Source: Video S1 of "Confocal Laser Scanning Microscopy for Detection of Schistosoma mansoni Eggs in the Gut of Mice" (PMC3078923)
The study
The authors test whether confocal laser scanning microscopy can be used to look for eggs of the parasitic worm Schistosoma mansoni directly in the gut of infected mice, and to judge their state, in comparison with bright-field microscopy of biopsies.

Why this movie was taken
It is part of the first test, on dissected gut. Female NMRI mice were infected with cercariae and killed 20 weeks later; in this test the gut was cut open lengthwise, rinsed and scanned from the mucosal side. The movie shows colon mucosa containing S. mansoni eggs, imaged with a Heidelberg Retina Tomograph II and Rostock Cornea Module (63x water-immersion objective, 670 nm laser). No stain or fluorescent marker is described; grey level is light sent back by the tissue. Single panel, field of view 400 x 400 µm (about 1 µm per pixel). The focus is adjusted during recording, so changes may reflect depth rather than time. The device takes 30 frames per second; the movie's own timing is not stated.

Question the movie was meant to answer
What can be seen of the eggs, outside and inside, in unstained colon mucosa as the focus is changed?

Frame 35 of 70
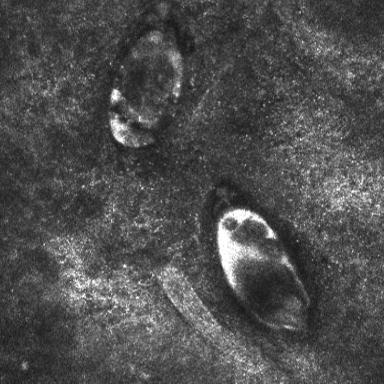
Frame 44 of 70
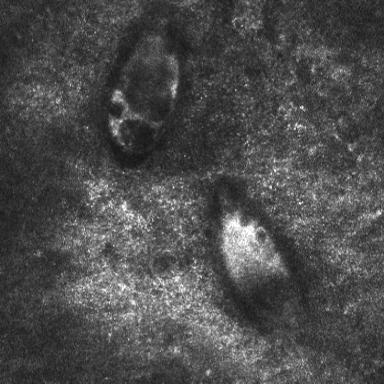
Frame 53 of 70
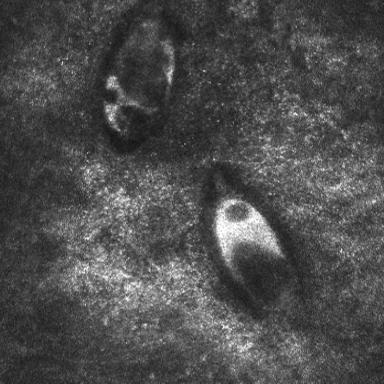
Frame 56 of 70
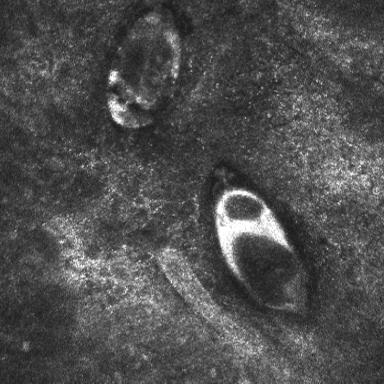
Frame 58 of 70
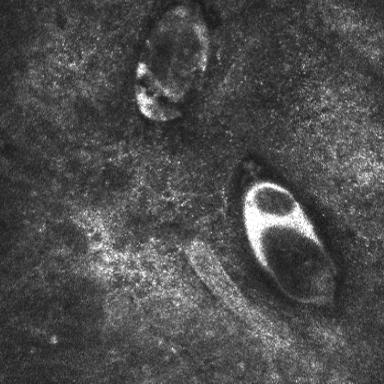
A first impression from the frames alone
One egg's contents rearrange while its neighbour repeats its earlier pattern. In frames 53-56 the second egg, the oblique band and the surrounding tissue return to patterns last seen around frames 42 and 35. The first egg does not: several small pockets and a half-faded bridge are replaced by one large vesicle and a complete dense bridge. Frame 52 helps with timing. The second egg shows the septate pocket it showed in frames 44-46, but the first egg has already lost the scalloped, pocketed edge seen then and has a concave lower boundary. The change had therefore probably begun before the larger tissue slide of frames 53-58, which weakens stirring by that slide as the cause. An active larva is the most interesting cause (inference). The second egg acts as a built-in depth control, which could turn a focus series into a label-free motility test.

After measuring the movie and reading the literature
A worm larva probably stirs inside its egg
In this focus scan of mouse gut, the contents of one of two parasite eggs rearrange while the other egg and the surrounding tissue look the same again at the same depth, most likely because a live larva is moving inside.

Two schistosome eggs lie side by side in mouse colon while the focus travels down and then back up. On the way back, 1 of the 2 eggs looks different although everything else looks the same. This observation holds.

I aligned the frames on the second egg and let it choose, for each late frame, the early frame at the same depth. Frame 53 pairs with 42, 54 with 38 and 56 with 35-36, at correlations of 0.97-0.99. The oblique band and background agree. So does the halo just outside the first egg's own shell, the critical control, as a local tilt would have shifted it. Inside the first egg, in the half away from the spine, correlation falls to about 0.5 for frames 54-56, where adjacent early frames give 0.93-0.98. Several pockets have become one smooth oval, the dark body's front lies about 6-9 µm nearer the pole, and bright fluid has reappeared along its left flank.

The cause was not tested. There is no viability test, no logged depth or time, and no second focus pass. Three measurements weaken the larval reading. The tissue jerks by about 10 px at frames 50-52, at the onset, so the first reader's argument that the change preceded tissue motion fails. Once the tissue settles the remaining movement is small: vesicle about 4 px, front about 3 px, flank unchanged, and in the last frames the halo drifts too. And the interior near the spine is also altered while the halo there is kept, which fits a moving larva but does not exclude a roll of the shell.

A living larva remains the best explanation, at about 80%. The neighbour was jerked equally and did not change, though it is only one control and may hold stiffer contents. The paper's second movie, one egg at fixed focus, shows a moving larva and passing vesicles directly.

The paper reports twitching in 4 of 28 mature eggs of this test and calls the eggs here viable, but does not say that one of them moves. Larval twitching, turning and lacunar vacuoles are described for S. japonicum eggs in water, and larval rotation in S. mansoni eggs. What is left as new is small: one unremarked instance, found by using a neighbouring egg as depth control. The unchanged second egg is not thereby shown to be dead, and whether vacuoles merged or merely left the focal plane cannot be told.

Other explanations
1. Passive stirring or slow settling after the tissue jerk or cap contact, about 12%. For: jerk at frames 50-53 and slide at 55-59 bracket the change; later change slows as tissue settles. Against: egg 2, jerked equally, keeps r 0.98-0.99, but n is one control egg and its contents may be less fluid, so this is not decisive.
2. The shell rolled in its pocket, about 5%. For: interior near the spine correlates 0.71-0.84 at matched depth v 0.89-0.97 in early controls; the spine is not in view. Against: halo at both ends stays 0.90-0.99 and outline differs by a median 0.75-1 px, though its top tenth by 3-4 px. A smooth roll would leave the halo intact, so it is not excluded.
3. Depth difference or local tilt, about 2%. Egg 1's own halo and egg 2 agree; no tested early frame reproduces the contents. Slow depth drift may contribute to 67-70 only.
4. Osmotic, heating or decay effects, about 1%; not tested. The scanned neighbour is unchanged.
5. Saturation or scaling: under 1% of pixels saturated in frames 28-70, and shapes change, not only brightness.

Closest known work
Nearest: PMC3078923 (source, opened): miracidia twitching in eggs in colon, same microscope. Left as new: that one egg in S1 also changes, shown by depth matching in a focus series.
PMC2575399 (opened, passages): S. japonicum; twitching, larva turning in the shell, large vacuoles and lipoid bodies in the lacuna. Differs: isolated eggs in water, other species.
PMC4931419 (opened, passages): S. mansoni larva rotating in the egg, 14.1 rpm, motion proposed as diagnostic. Differs: in water, not in tissue.
PMC3328486 (opened, passages): related instrument in human bladder; no miracidia seen in the eggs.

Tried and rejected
The band box in a check was poorly placed (r 0.63-0.80, inconsistent shifts); redone after alignment in a check. Egg-2 tracking failed at frame 50, so whole-field steps were used. Pocket segmentation merges or breaks at 38-42 and 62-70; its counts are not used. Front positions before frame 22 are not trusted. Rejected: that the change began before tissue moved; that the left flank continues to open in 62-70; that the fall near the spine corner shows a changed surround (the halo there is kept, the interior is what changes). Frames 1-48 alone cannot show motion because depth changes. Seven searches (14, 15, 18, 19, 24, 25, 27) found no closer paper.

